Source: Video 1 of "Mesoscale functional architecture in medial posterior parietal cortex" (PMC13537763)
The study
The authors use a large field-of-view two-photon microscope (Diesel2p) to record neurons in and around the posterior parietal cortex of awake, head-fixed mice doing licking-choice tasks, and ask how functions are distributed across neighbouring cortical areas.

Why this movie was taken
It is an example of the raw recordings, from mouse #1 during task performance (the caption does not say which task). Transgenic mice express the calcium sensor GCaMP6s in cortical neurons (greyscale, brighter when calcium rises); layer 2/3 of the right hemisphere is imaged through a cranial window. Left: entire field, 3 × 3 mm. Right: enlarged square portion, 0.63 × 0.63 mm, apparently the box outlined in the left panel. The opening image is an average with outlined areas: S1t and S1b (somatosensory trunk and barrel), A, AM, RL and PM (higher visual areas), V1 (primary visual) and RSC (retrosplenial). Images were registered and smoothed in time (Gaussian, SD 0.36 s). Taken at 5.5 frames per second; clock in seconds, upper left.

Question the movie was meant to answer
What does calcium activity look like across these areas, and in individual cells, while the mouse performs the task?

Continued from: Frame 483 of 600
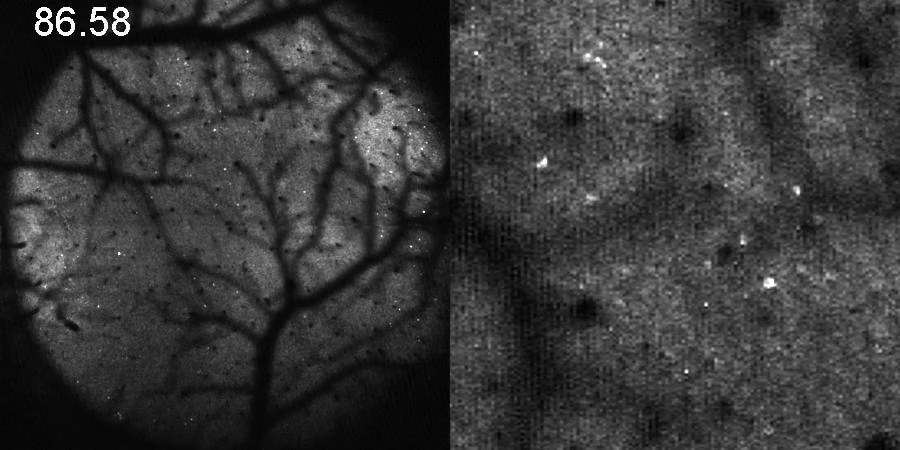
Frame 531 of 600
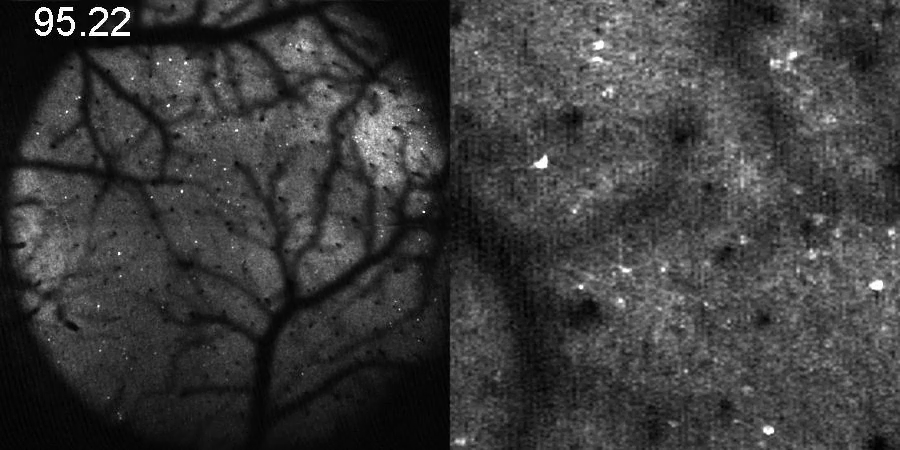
Layer 2/3 of S1t/A ends the relay, nearly falls silent, then rebuilds a broad ensemble after several seconds of firing in only a few cells. The medial neuron outlasts the late group, is faint by 89.46 s and briefly re-fires near 90.3 s. At 90.90 s the lateral-edge neuron and a soma with a thin process light up; the process, probably its dendrite, is still bright with the soma at 92.34 s, which suggests continued spiking. An anterior soma, weak at first, stays bright from 92.34 s. The lateral-edge neuron is dark at 92.34 s and bright again at 93.78 s, so it fired at least twice before the swell.

Medial RSC is active through this lull, rising about 12% at 89.3 s and 10% at 92.9 s and returning to baseline as S1t takes over. By 95.22 s many somata join across the wider field, the medial neuron returns, S1t is up about 20% and S1b about 10%. That repeats the order seen near 81–85 s. A posterior neuron, probably the one that led at 81.72 s, joins only now, which weakens the idea that a lower threshold makes it fire first. The last three swells lie about 11 s apart, as trials might, though earlier spacing varied.

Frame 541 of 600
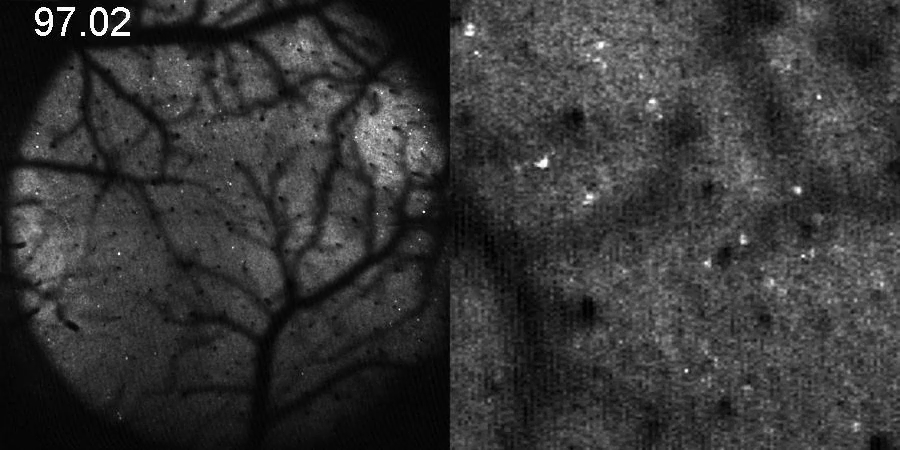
Layer 2/3 of S1t/A peaks at about 95.8 s, with S1t up about 28% and S1b 11–16%, and again hands over to a later group. The posterior neuron fades from 95.76 s and the lateral-edge neuron from 96.12 s, and both are dark by 97.02 s. The vessel-side soma, faint at 95.22 s, strengthens by 95.58 s. Somata about 70 and 100 µm from it are bright by 96.12 s, and a beaded chain glows from 95.76 to 96.66 s. The three somata match those of the 73.8 and 84.8 s relays, so this is their third return: they rise around the swell's peak and outlast the early cells.

Such repetition favours a recurring task phase. The 70 µm soma now rises almost with the vessel-side one, rather than about 1.6 s later as at 75.4 s, which fits a shared drive with variable timing better than a fixed cell-to-cell chain. Two more somata join at 96.12–96.48 s and the medial neuron again spans both groups. S1b falls back to baseline by 97.02 s while S1t still holds a little signal, as expected if the late group belongs mainly to S1t/A; medial RSC stays flat throughout.

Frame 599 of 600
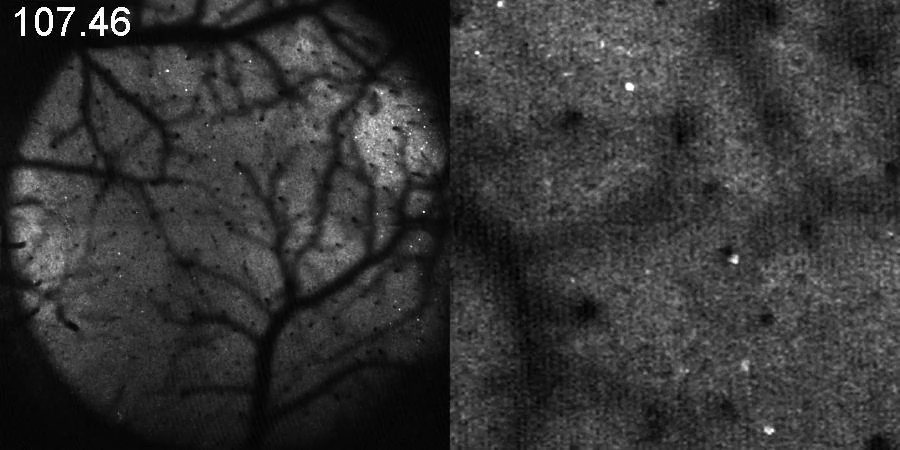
Layer 2/3 of S1t/A lets the last relay die away, nearly falls silent, then runs another swell and a different handover. By 98.82 s one anterior soma stands out; by 100.44 s a few more are faintly active. By 102.24 s many somata fire across the wider field, the lateral-edge neuron among them. This swell comes only about 7 s after the last, so the 11 s spacing was not a fixed cycle.

The population now resembles the swells at 1.6 and 59 s rather than the last three. By 104.04 s the lateral-edge neuron is fading to a ring while a soma in a vessel hole shines. It is not the relay cell of 73.8–97 s, which stays dark about 30 µm away, but the one that fired after those two earlier swells. A cell of the 61 s chain and one of its companions join by 105.66 s, so an early-to-late sequence returns. The vessel-hole soma is still lit, though dimmer, at 107.46 s.

S1b shares this return: its anteromedial patches brighten about 23% near 104.8 s, when the posterolateral part has already dropped back. Medial RSC begins to rise only at the end. Without behavioural markers, task, licking and arousal remain inseparable.

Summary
Layer 2/3 neurons of S1t/A process information through sparse, recurring ensembles. Spikes admit calcium, GCaMP6s binds it, and each burst appears as a transient of about a second or more. Scattered somata fired together in broad swells, peaking near 1.6, 9.5, 17, 25.6, 33.7, 40.1, 51.8, 59.5, 66.2, 73.6, 85.1, 95.8 and 102.6 s, separated by smaller groups or near silence, as at 47.5, 57 and 79 s. Spacing ranged from about 6 to 12 s, so no fixed clock drives them. The swells fall into families. Those near 1.6, 59.5 and 102.6–104 s reassembled one population (pattern correlations about 0.5–0.7); those near 25.6, 33.7, 52–53, 66, 73.6, 85 and 95.8 s drew, to varying degrees, on another, and the two families shared almost nothing. Neighbouring areas took part. S1b brightened by 15–28% with the strongest swells, in anteromedial patches near 2, 59 and 105 s but most in its posterolateral part at 40 s. Medial RSC rose 10–17% mainly in S1t's lulls, near 8, 22, 49, 81.5, 89 and 93 s. Expression or optics may explain why S1b and RSC are brightest at rest, but not these changes.

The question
The movie answers this partly. In individual cells, activity is clear: sparse somatic transients with staggered onsets, overlapping ensembles and occasional lit processes. Frame 173 (30.78 s) shows few active cells, frame 329 (58.86 s) many, frame 471 (84.42 s) a different mixture, and frame 599 (107.46 s) only a few again. Across areas, activity alternates: S1t and often S1b brighten together, while medial RSC tends to lead or fill the gaps. Visual areas also brighten between swells, but they are dim and the background outside the window rises as well, so their size is uncertain. The link to the task is not answered by this movie alone: without trial, lick or movement times, sensory, choice, motor and arousal signals are inseparable.

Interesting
1. The two families may be left- and right-choice trials. In the study's trial-averaged Video 3 of the same mouse, left-choice trials light anteromedial S1b and right-choice trials more posterolateral S1b. Here the S1b pattern at 104 s matches the left map better (correlation 0.88 against 0.53) and that at 40 s the right map (0.73 against 0.44), although many swells match both similarly. Choice-selective sequences are known in mouse posterior parietal cortex (PMC6300355). Confidence is low to moderate, since the trials here are unlabelled and may come from another task. Align extracted traces to choice and licks.

2. Each family ended with its own late group. A soma in a vessel hole fired after the swells at 1.6, 59.5 and 102.6 s; a different soma about 30 µm away, with cells about 70 and 100 µm from it, fired around and after those at 73.6, 85.1 and 95.8 s. They may encode a later task phase or receive local relay. Confidence is moderate, since onset order varied. Photostimulate early cells to test relay.

3. Partnership depended little on distance. Two neurons about 170 µm apart correlated at 0.67 over the recording, while a pair 26 µm apart did not (−0.12). Across about 300 detected sites, correlation of signal rises fell only from 0.16 at 15–30 µm to 0.11 beyond 300 µm. Input or tuning may shape partnership more than proximity. Confidence is moderate; neuropil was not subtracted, so repeat this on extracted cells.

4. Medial RSC often rose 2–4 s before an S1t swell, as near 49, 81.5 and 93 s, but not before every one. In Video 3 it lights early after visual onset and S1t seconds later, so it may carry a sensory or expectation phase. Confidence is low to moderate; align both areas to stimulus onset.

